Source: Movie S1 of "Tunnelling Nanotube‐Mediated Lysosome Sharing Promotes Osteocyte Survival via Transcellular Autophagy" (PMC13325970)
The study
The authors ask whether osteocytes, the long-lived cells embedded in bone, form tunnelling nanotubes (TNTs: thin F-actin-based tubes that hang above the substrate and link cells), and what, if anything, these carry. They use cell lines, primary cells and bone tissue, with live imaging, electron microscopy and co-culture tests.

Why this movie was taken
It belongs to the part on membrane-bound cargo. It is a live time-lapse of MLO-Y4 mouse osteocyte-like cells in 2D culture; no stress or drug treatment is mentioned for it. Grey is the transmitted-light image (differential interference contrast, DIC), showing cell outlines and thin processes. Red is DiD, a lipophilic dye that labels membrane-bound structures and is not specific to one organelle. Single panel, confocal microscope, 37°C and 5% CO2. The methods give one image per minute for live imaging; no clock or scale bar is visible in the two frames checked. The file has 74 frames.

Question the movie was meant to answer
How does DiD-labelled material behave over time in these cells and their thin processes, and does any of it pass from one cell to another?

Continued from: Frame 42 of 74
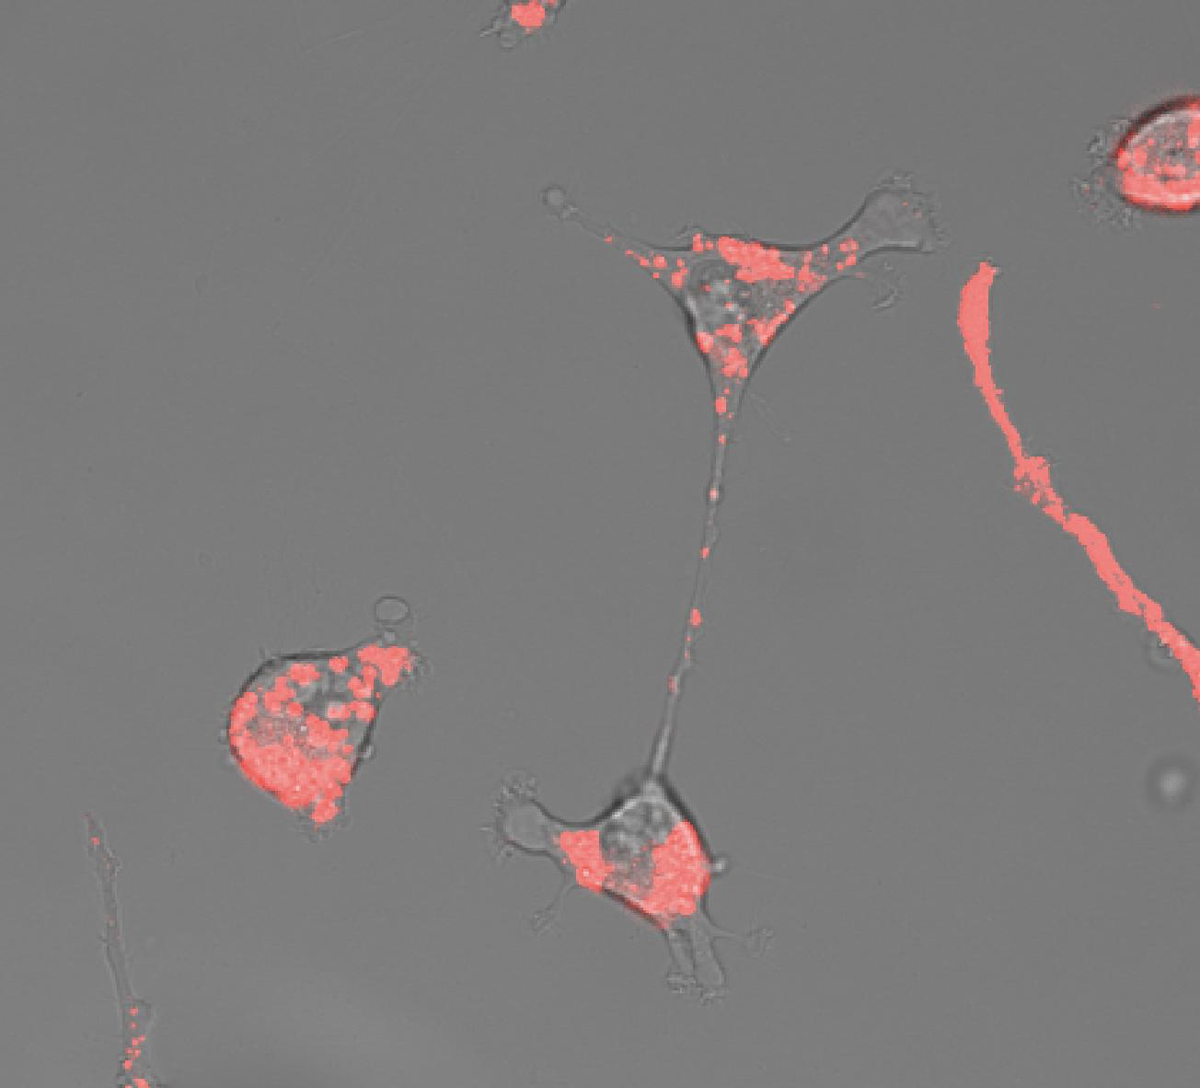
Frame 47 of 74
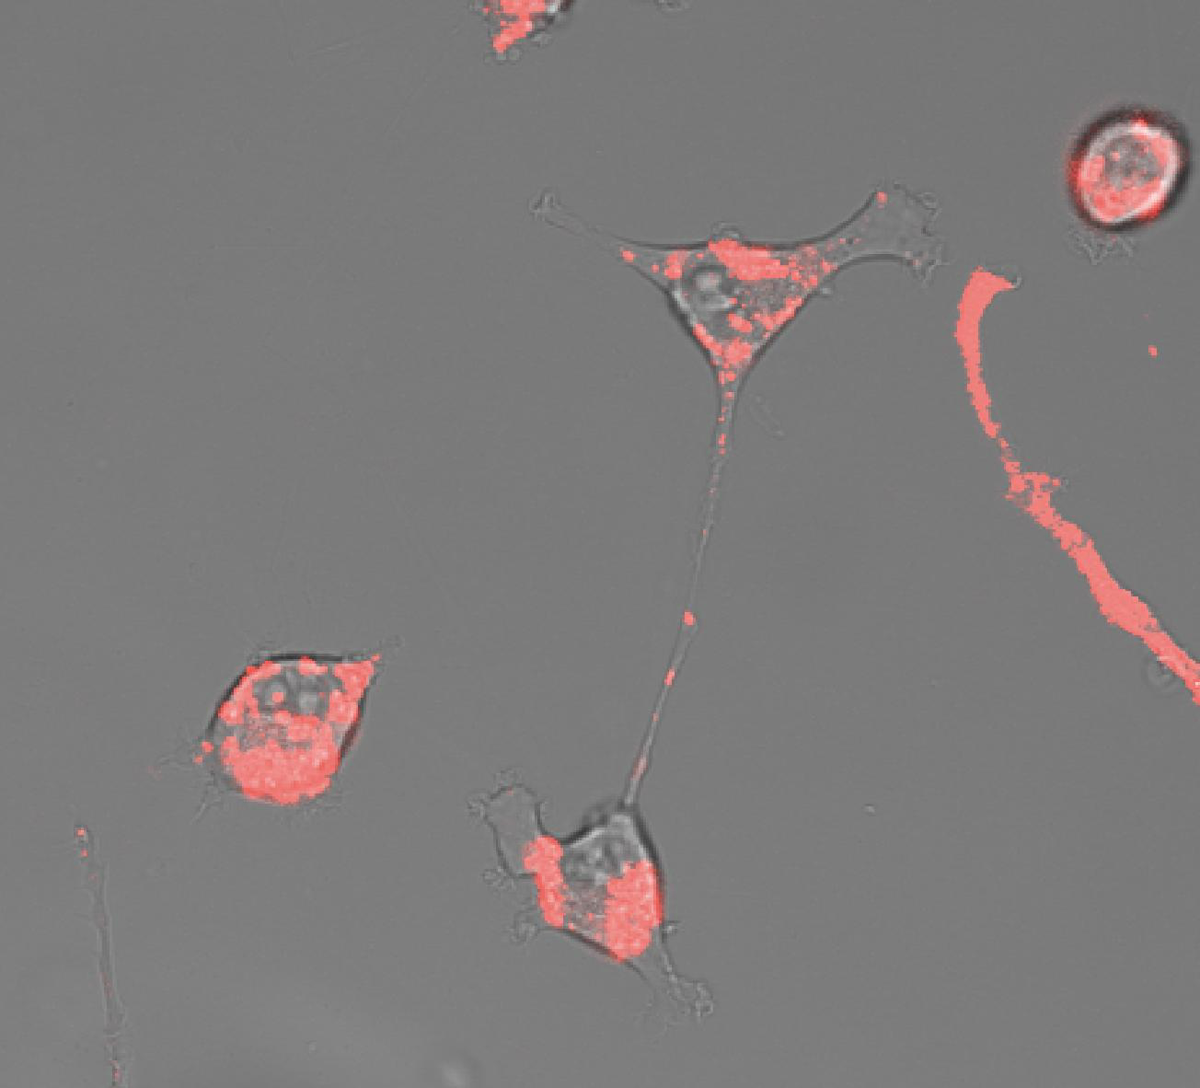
The bridge keeps lengthening because both cells move, the compact cell somewhat more than the elongated one. The gap between the compact cell's apex and the nearest steady cargo spot widens, so new thread may be paid out at that end. The cargo is not a fixed mark on the thread, however, and its own movement could widen the gap.

Membrane cargo shuttles inside this stretching bridge. The brightest spot moves toward the compact cell between frames 42 and 43, then largely reverses by frame 47, while the second spot drifts slowly toward the elongated cell. A smaller spot nearly joins the main one by frame 45, then appears farther back by frames 46 to 47. Such reversals are more consistent with motors or local membrane flow than with passive stretching. From frame 45 faint cargo also lies close to the compact cell's apex, drawn from either cell, and no punctum enters the body.

The compact cell spreads its bulb into a broad, DiD-poor lamella while DiD-labelled cargo reaches its base. The polygonal cell loses its bleb by frame 43, by retraction or detachment, withdraws much of its corner process and protrudes fine spikes on the opposite side, so its polarity remains unstable.

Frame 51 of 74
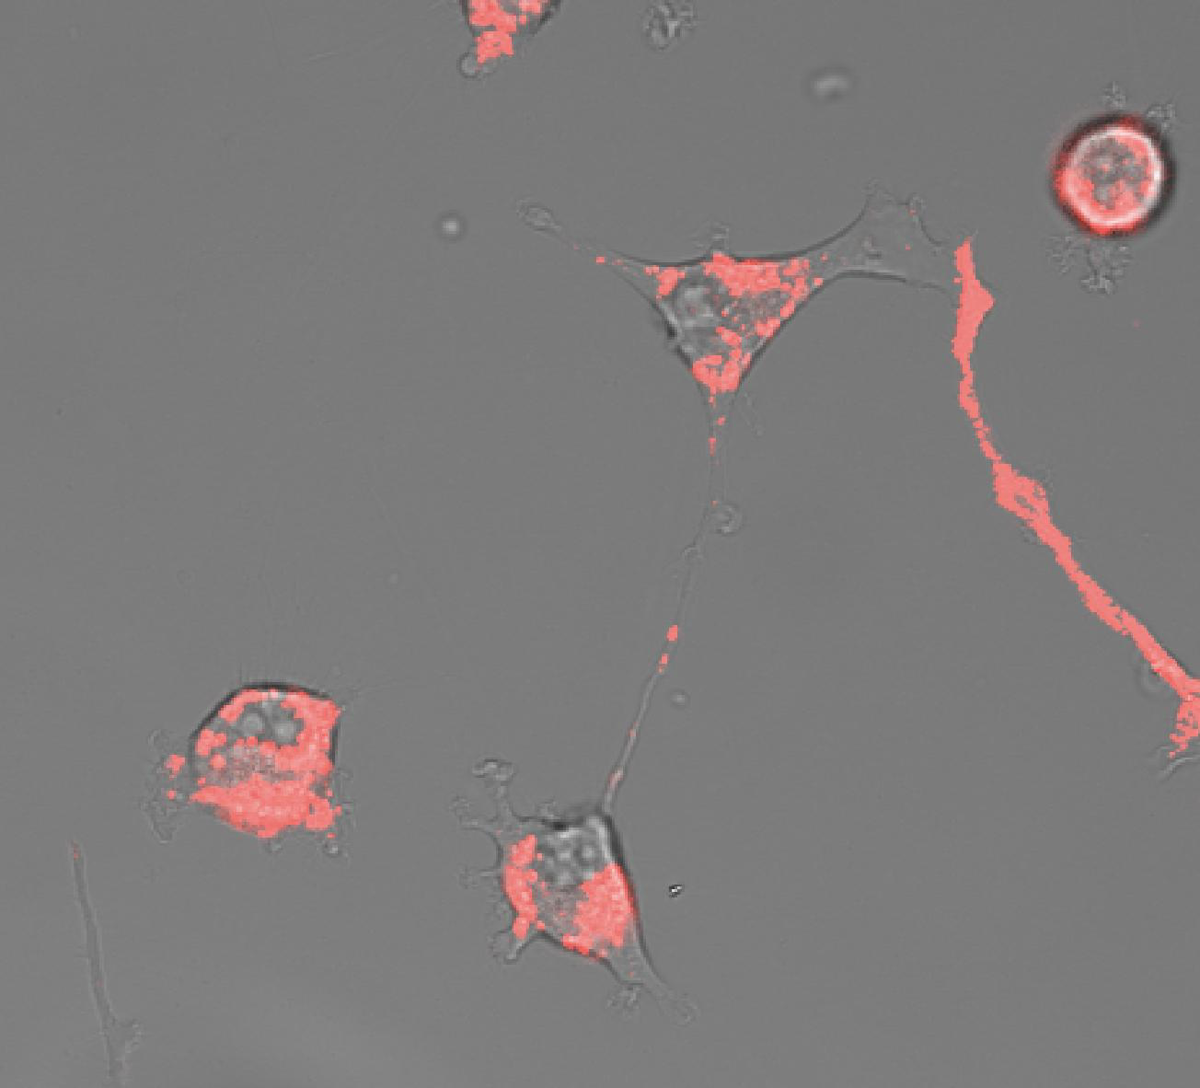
The elongated cell makes a possible second connection: its lamella advances, probably by actin polymerisation, and by frames 50 to 51 its edge meets the heavily labelled cell's process, whose hooked tip has reshaped. The lamella stays DiD-poor, so this shows apparent contact, not continuity or transfer.

Along the original bridge, separation pauses. A DiD-poor bulb sprouts near the elongated cell's neck from frame 48, and the thread bends beside it by frame 51. Local protrusion or membrane swelling could explain this; if the bulb grips the substrate, this stretch is not freely suspended. The main bridge punctum holds its place while a smaller one closes on it, suggesting local motion back toward the elongated cell. Cargo at the other end stays near the compact cell's apex, without visible entry.

The compact cell's lamella collapses into branched processes, leaving most cargo behind. The polygonal cell loses its corner process by frame 48, then sends puncta into a short protrusion from its lower flank, repolarising again.

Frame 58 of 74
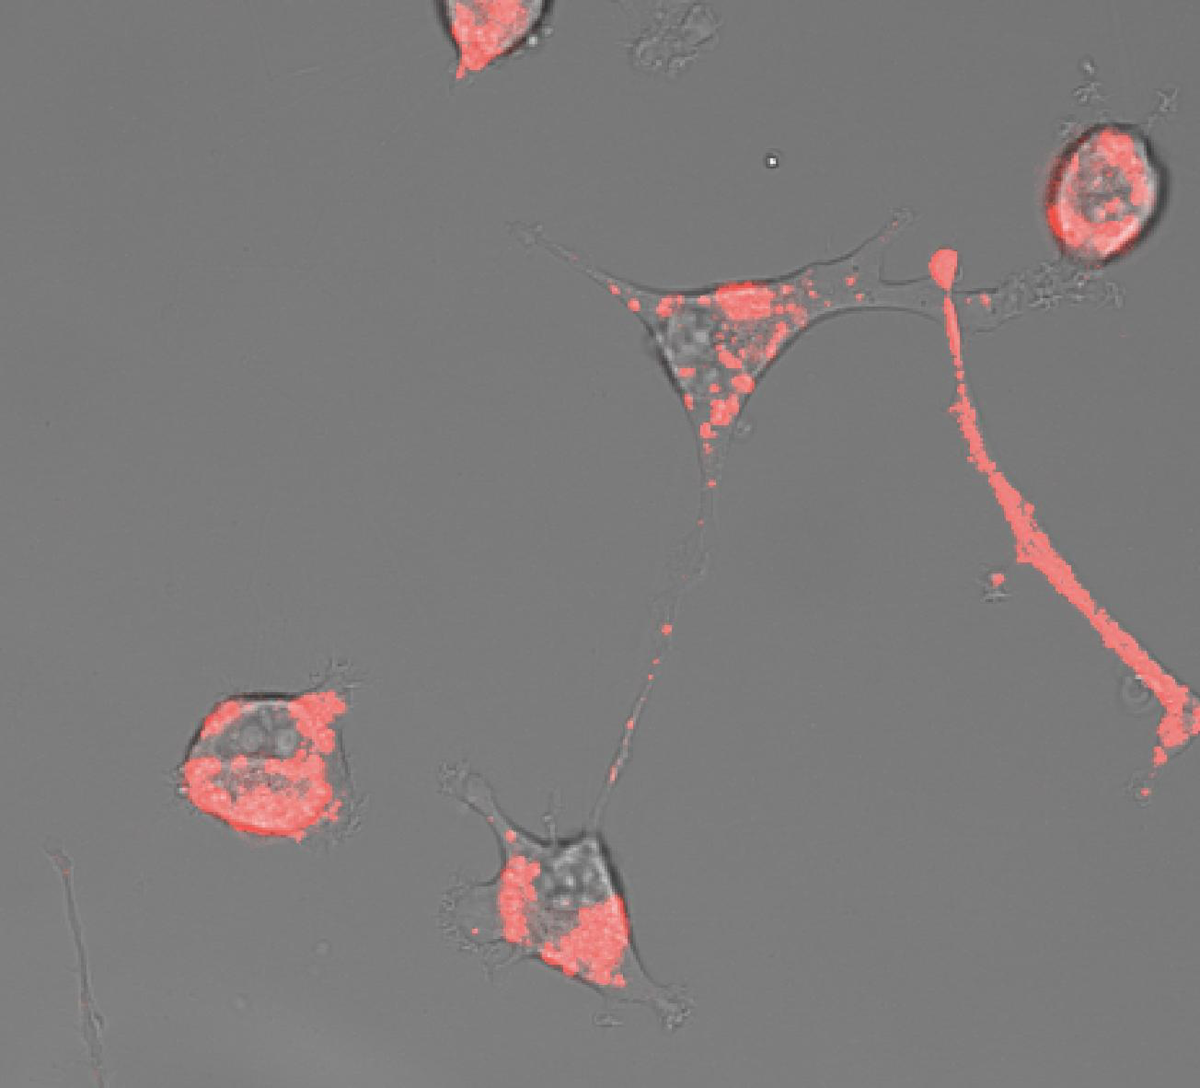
The elongated cell drives its lamella past the heavily labelled cell's process, so their contact now looks more like crossing than end-to-end joining. A ruffled edge emerges beyond that process by frame 52, probably actin-driven, and by frame 58 meets ruffles beside the rounded cell. DiD puncta follow from the elongated cell's body, and a few appear beyond the crossing by frames 57 to 58. The elongated cell probably supplies them, but the overlapping bright process leaves their origin uncertain. That process rounds its tip and thins below it while the tip holds its ground, so membrane redistributes along it without net retraction.

Within the original bridge, cargo runs toward the elongated cell. A punctum separates from the main spot by frame 53, speeds up, and appears to reach the neck by frame 57; the main spot starts the same way over frames 57 to 58. The bridge is still intact, so this favours motors over recoil. Some of this cargo may come from the compact cell, but mixing within the bridge hides its origin. The neck bulb subsides by frame 55, favouring transient protrusion or swelling.

The polygonal cell withdraws its flank cargo and reloads its opposite corner, repolarising again.

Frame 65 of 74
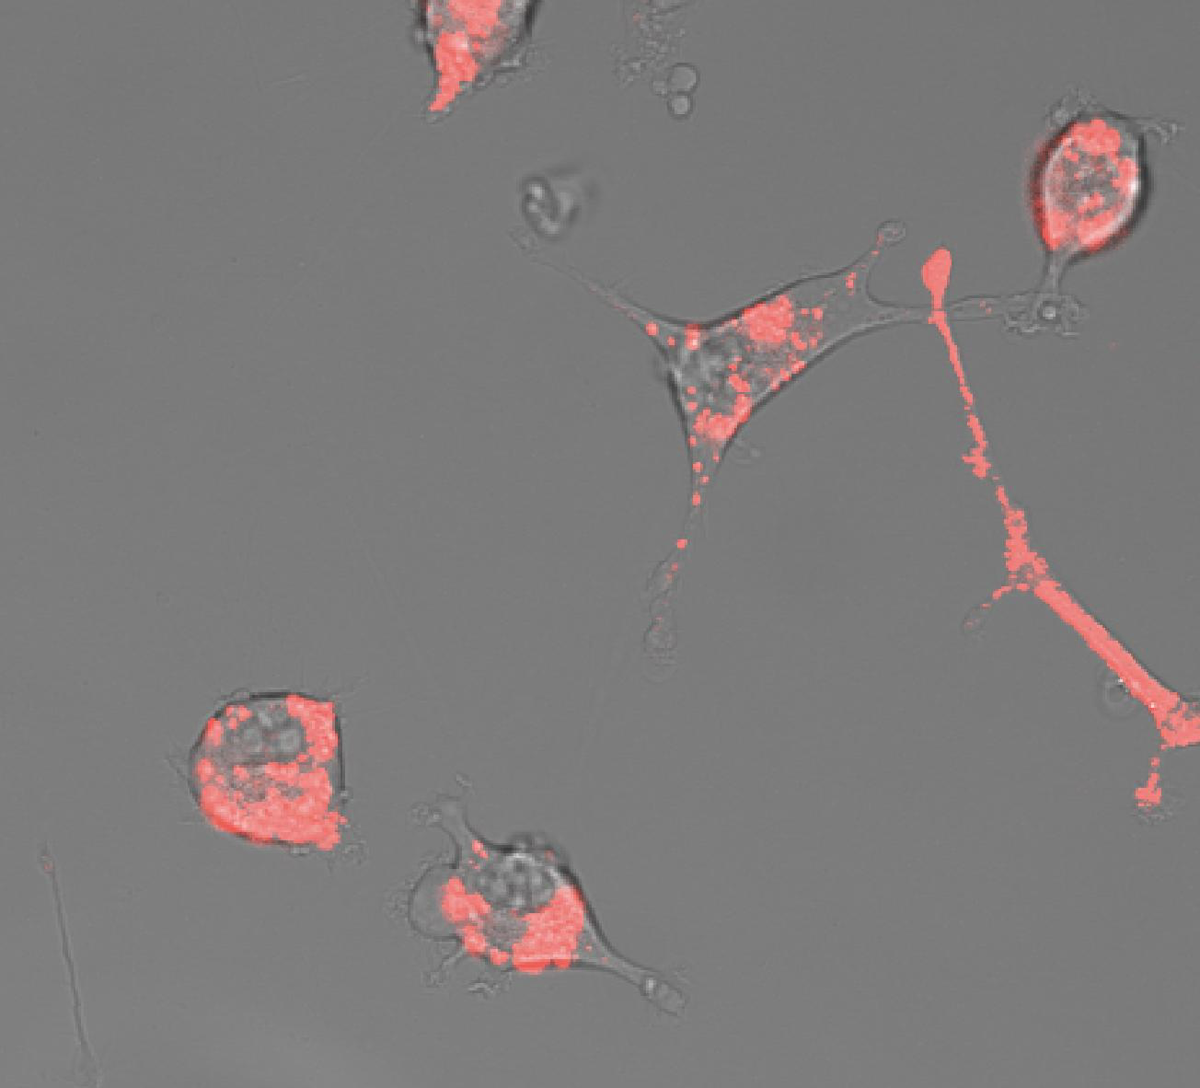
The bridge fails at the compact cell's end between frames 59 and 60, ending the main candidate route for transfer. Within a minute its free end recoils by nearly half the thread's length toward the elongated cell, implying tension and weak attachment there. A very faint line remains in the gap afterward, possibly a retraction fibre, so the break may not be complete.

The cargo visible near the compact cell's apex probably recoils with the thread: puncta are bunched near the stump's tip by frame 60. The main bridge punctum, already moving before the break, keeps stepping toward the elongated cell's neck through frame 65, so recoil alone does not explain its run. The stump tip swells into a DiD-poor bulb by frame 65, probably collapsed surplus membrane. If part of this cargo came from the compact cell, the elongated cell now holds it on its own side of the break.

The compact cell rounds its former apex and extends an opposite process. The elongated cell's lamella narrows into a thin arm, and the rounded cell has a short stalk reaching its ruffled tip by frames 64 to 65. This looks like a new contact, though continuity and DiD transfer remain unshown. The heavily labelled process thins and beads while its tip keeps its forward position, so its membrane is being redistributed rather than withdrawn.

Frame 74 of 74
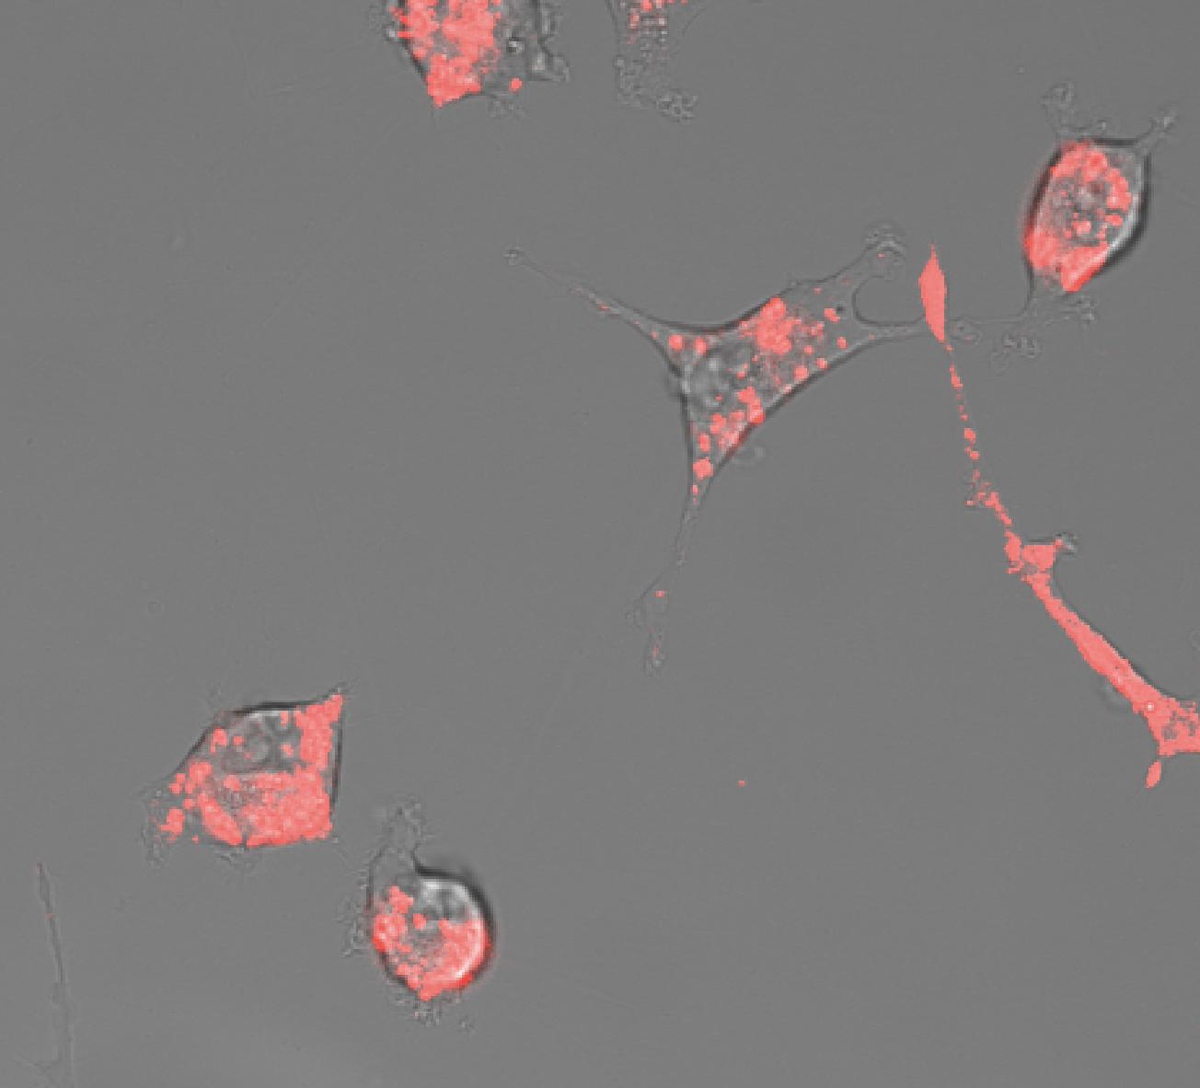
The elongated cell takes in the main bridge punctum: it steps up the stump, reaches the neck by frame 69 and joins a cluster at the base of the cell body by frame 70. Because the stump hardly shortens meanwhile, recoil is over and motors probably carry it, leaving only faint puncta near an apparently anchored tip. If its origin traces back to the compact cell's plug, this is the best candidate for transfer in the movie. The spots merged and split inside the bridge, all cells were already labelled, and images are a minute apart, so transfer stays unproven.

The compact cell, released from its partner, pulls in its rear. Its trailing process shortens by frame 69 and is gone by frame 71, as the body rounds and shifts toward the polygonal cell, probably by adhesion release and actomyosin contraction. By frame 74 it sends out a DiD-poor process, so cargo again lags behind new membrane. The polygonal cell instead spreads at two opposite corners, and DiD puncta fill both.

The contact with the rounded cell persists as a thin thread, with no visible DiD crossing. The heavily labelled process beads further while its tip swells into a spindle without retracting.

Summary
MLO-Y4 cells explore with actin-driven protrusions while their membrane cargo, probably mostly endosomes and lysosomes, follows later. Times assume one image per minute, with frame 1 as 0 min; two images are repeated, so they may be off by a minute or two. An elongated and a compact cell begin linked and move apart, drawing their connection into a long thread by about 41 min (frame 42). Cargo enters it from both ends. The compact cell sends a strand out of its main cluster that becomes a plug in the bridge by about 10 min (frame 11), and the elongated cell's neck later adds smaller puncta. Inside, spots merge, split and reverse, probably through motors combined with membrane flow. From about 56 min the main punctum runs toward the elongated cell. The thread breaks at the compact cell's end at about 58 to 59 min and recoils, implying tension, and the punctum joins the elongated cell's neck by about 69 min (frame 70). Meanwhile the elongated cell's lamella crosses a heavily labelled process at about 50 to 57 min, then narrows into a thread reaching a rounded cell. The polygonal cell repeatedly changes polarity, and cargo refills its new corners.

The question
The movie answers this partly. It clearly shows DiD-labelled cargo entering, moving within and leaving thin processes: frames 4 to 12 show the compact cell's strand passing into the bridge, frames 24 to 30 show loading from the elongated cell, and frames 53 to 70 show puncta running into the elongated cell's neck. Together these make transfer from the compact to the elongated cell plausible. It is not proven: label smears in frames 22 to 23 and spots merge in frames 40 to 41, so no single punctum can be followed from one body to the other, and it is unclear where one cell's membrane ends and the other's begins in the bridge. In the reverse direction, a punctum approaches the compact cell in frames 1 to 5 and another in frames 26 to 30, but neither visibly enters. The later contact, still present at frame 74, shows no resolved crossing. All the cells carry DiD and sampling is sparse, so fast or dim transfer could be missed. Suspension above the substrate and cytoplasmic continuity are also untested.

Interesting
1. The main punctum began its run toward the elongated cell before the bridge broke and continued after the recoil ended. Breakage may therefore leave one partner with cargo the other had loaded. Confidence is high for the run and low for a compact-cell origin. Photoconverting labelled cargo in one cell before separation, with microtubule imaging, could test this.

2. Lobes, blebs and lamellae often began DiD-poor, with puncta entering later or not at all. Cargo entry may require microtubules or a mature actin core. Confidence is high for the lag and low for the mechanism. Imaging microtubules, F-actin and LAMP1 together, with low-dose nocodazole, would test it.

3. The elongated cell's broad lamella narrowed into a thin contact with the rounded cell (frames 58 to 74). Thin links may therefore arise from collapsing lamellae as well as from separating cells. Confidence is moderate for the shape change and low for true connection. Three-dimensional imaging and co-culture of differently labelled cells, with photoactivated cytoplasmic GFP in one, could test height and continuity.

